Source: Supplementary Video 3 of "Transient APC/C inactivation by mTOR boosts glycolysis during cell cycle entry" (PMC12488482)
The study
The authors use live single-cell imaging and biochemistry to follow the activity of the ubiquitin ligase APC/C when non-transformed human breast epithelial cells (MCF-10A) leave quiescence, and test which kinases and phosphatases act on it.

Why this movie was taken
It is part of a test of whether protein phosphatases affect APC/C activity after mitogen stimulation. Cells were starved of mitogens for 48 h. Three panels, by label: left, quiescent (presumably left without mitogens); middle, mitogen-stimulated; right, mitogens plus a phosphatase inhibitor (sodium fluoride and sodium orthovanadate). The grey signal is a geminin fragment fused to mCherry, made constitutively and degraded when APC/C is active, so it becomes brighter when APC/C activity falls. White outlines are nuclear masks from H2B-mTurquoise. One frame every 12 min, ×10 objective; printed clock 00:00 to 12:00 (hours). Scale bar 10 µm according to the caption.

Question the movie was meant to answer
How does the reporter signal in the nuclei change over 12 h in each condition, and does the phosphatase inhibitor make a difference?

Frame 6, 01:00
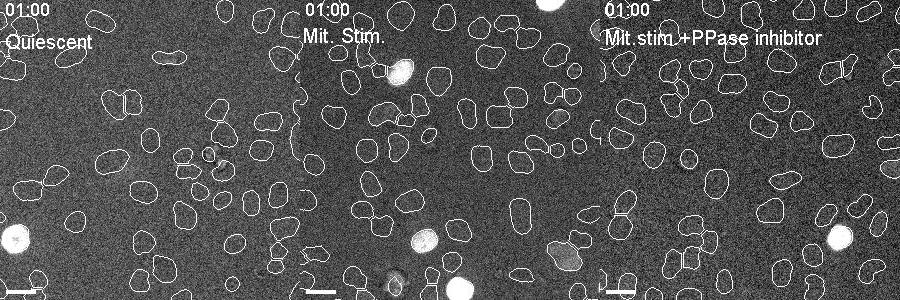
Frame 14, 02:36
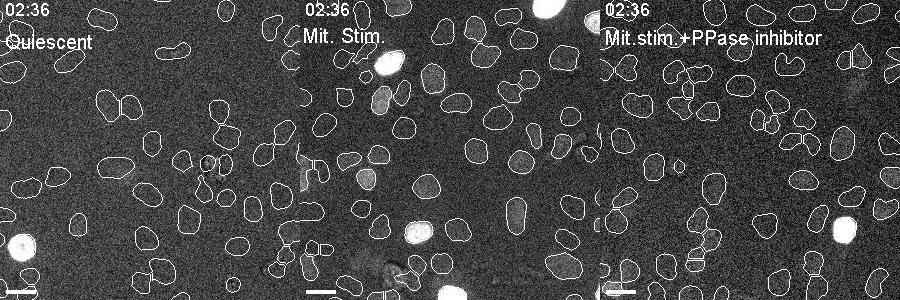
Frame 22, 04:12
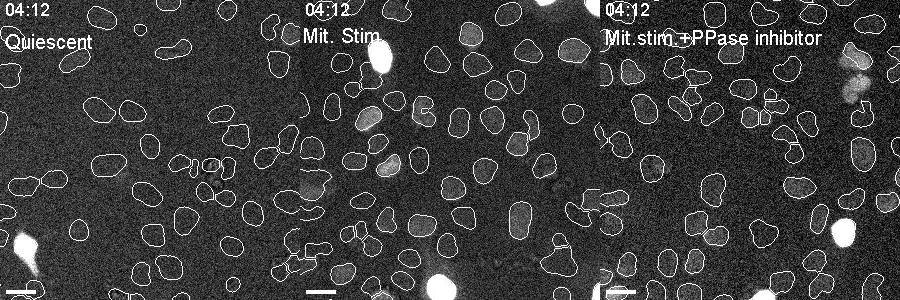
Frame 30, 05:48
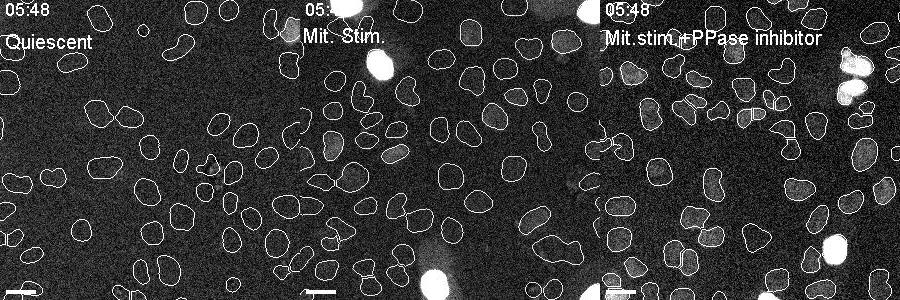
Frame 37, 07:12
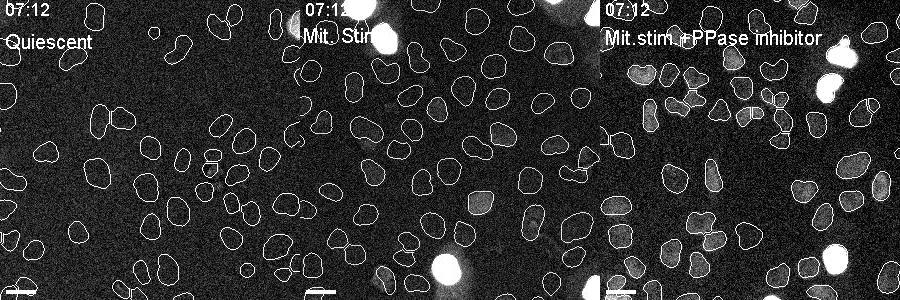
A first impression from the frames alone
Two inhibitor-treated cells switch fully to high reporter hours before any steep riser with mitogens alone. Seen: both nuclei are near baseline until about 02:24, faint at 03:00, clearly bright by 04:48 and saturated by about 06:00. The first steep riser with mitogens alone only starts near 06:24 and needs about 3 h to reach near saturation. The pair therefore climbs at a broadly similar rate but starts about 3 h earlier, while the rest of the treated field creeps to an intermediate plateau. Inference: the inhibitors do not block complete APC/C loss in every cell. When restraint is not reversed, a few cells may run straight from the early partial phase into full inactivation, which suggests a threshold or positive feedback (for example CDK2 or Emi1). Stress, failed degradation, or cells already close to commitment could also explain it. With only two cells, probably related, this is an anecdote until counted.

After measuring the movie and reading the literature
Two early bright cells are not inhibitor-specific
Two neighbouring drug-treated cells switch their reporter on unusually early and keep it on, but early rises also occur in single cells without the drug, and the paper's own single-cell plots already contain such traces.

The decisive tests (CDK2, EdU, Emi1, a non-degradable reporter, slopes over many fields) cannot be run here, so mechanism is untested. What can be checked is whether the early rise is real and whether it needs the drug.

It is real, in 2 of about 45 outlined treated nuclei, perhaps one event if they are sisters; no division is seen. Both are dark and in the field beforehand, cross 40 display units at 3.2 h and 150 at 4.8 h together, and stay clipped to 12 h. The steep mitogen-only cell in the same movie crosses 40 at 6.8 h and climbs more slowly (44 against 61-76 units/h). The remaining treated field rises gradually, its median reaching 22 at 6 h and 70 at 10 h.

An early rise does not need the drug. One nucleus in the quiescent panel of the same movie goes from dark to 150 between 3.8 and 6.6 h, without mitogens, though about an hour later and more slowly than the pair. In Video 2, five of five drug-free cells that I chose to follow, two with mitogens alone and three with CDH1(T129D), reach 150 by 2.2-2.8 h. Two of the T129D cells are a touching pair rising together. Display scaling differs, so heights cannot be compared across movies.

Staying up is different. All five of those cells fall again, one only after 10 h, while the treated pair does not. This is what the paper's conclusion predicts: the inhibitor blocks reactivation. It is equally what a feedback switch would predict, and this movie cannot separate them.

The paper plots such cells. Fig. 3b shows several inhibitor traces at the axis top by about 4.5-6 h, at the edge of a broad fan, and two steep quiescent traces. Against my reading, the matched mitogen panel of Fig. 3b has early peaks only to about 290 of 400 and no trace at the top before about 7 h. In its favour, Extended Data Fig. 5m shows mitogen traces reaching the top by about 4-6 h, most then falling, and Fig. 1f a few high early peaks.

I therefore read the pair as the high tail of the ordinary early pulse, not reversed because of the inhibitor (about 60%). Incomplete quiescence is the main rival (25%), supported by mitogen-free risers and CDK2-rising quiescent cells. Inhibitor-released CDK2 or Emi1 feedback is possible (8%) but not needed; Emi1-dependent irreversibility is already described in MCF-10A (PMC7576148). Nothing new remains beyond the description of this pair, and a reminder that median curves hide a wide spread.

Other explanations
1. Cells not fully quiescent or near S phase at time 0, entering early whatever the drug: about 25%. For: one mitogen-free riser in Video 3; two mitogen-free steep traces in Fig. 3b, one from about 1.5 h; CDK2-rising cells in quiescent cultures, Extended Data Fig. 10c; nuclei already bright at frame 1. Against: the quiescent riser starts about 1.2 h later and is slower than the pair; the pair's onset fits the mitogen pulse.
2. Threshold or positive feedback (CDK2, Emi1) turning the unreversed dip into full loss: about 8%. For: the pair stays clipped to 12 h, while 5 of 5 drug-free early risers in Video 2 fall; steeper than the later mitogen riser; matched Fig. 3b control lacks such early tops. Against: blocked reactivation alone predicts the same; no CDK2, EdU or Emi1 readout.
3. Toxicity, failed degradation or high reporter expression in these two cells: about 7%. MG132 also gives steep rises. Late cytoplasmic glow is nonspecific; no death seen by 12 h.
4. Display, focus or cells moving in: rejected for the rise itself.

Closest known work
PMC12488482 (opened; source) is nearest: same condition, early high traces plotted in Fig. 3b and, without inhibitor, in Extended Data Fig. 5m; not singled out or tested. Left as new: only the description of this pair.
PMC7576148 (opened, passages): MCF-10A starvation-release with a degron APC/C reporter; Emi1 makes APC/C loss irreversible, and with CDK4/6 inhibited APC/C can be lost before Rb and stay reversible. Differs: no phosphatase inhibitor.
PMC8343065, PMC9546874, PMC4802413 (abstracts in search only): heterogeneous exit from quiescence and switch-like commitment. No paper on early full risers under phosphatase inhibition was found in searches 25-28 and 37.

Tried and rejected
Automatic outline tracking: first threshold failed; the second gave 50 and 59 tracks in the quiescent and inhibitor panels but only 11 in the mitogen panel; outline snapshots failed there after about 6 h. No population slope distribution is claimed; chosen cells were followed from hand-placed seeds, so Video 2 cells are a selected set without a denominator. Blob counts may include text and scale bars and are unused. A treated cell at the lower-left edge was already saturated when it came in and was not counted. Corrected on rechecking: the long-lasting mitogen-only cell in Video 2 is not a permanent switch; it dims from about 10.4 h to 46 units at 12 h with no division seen.

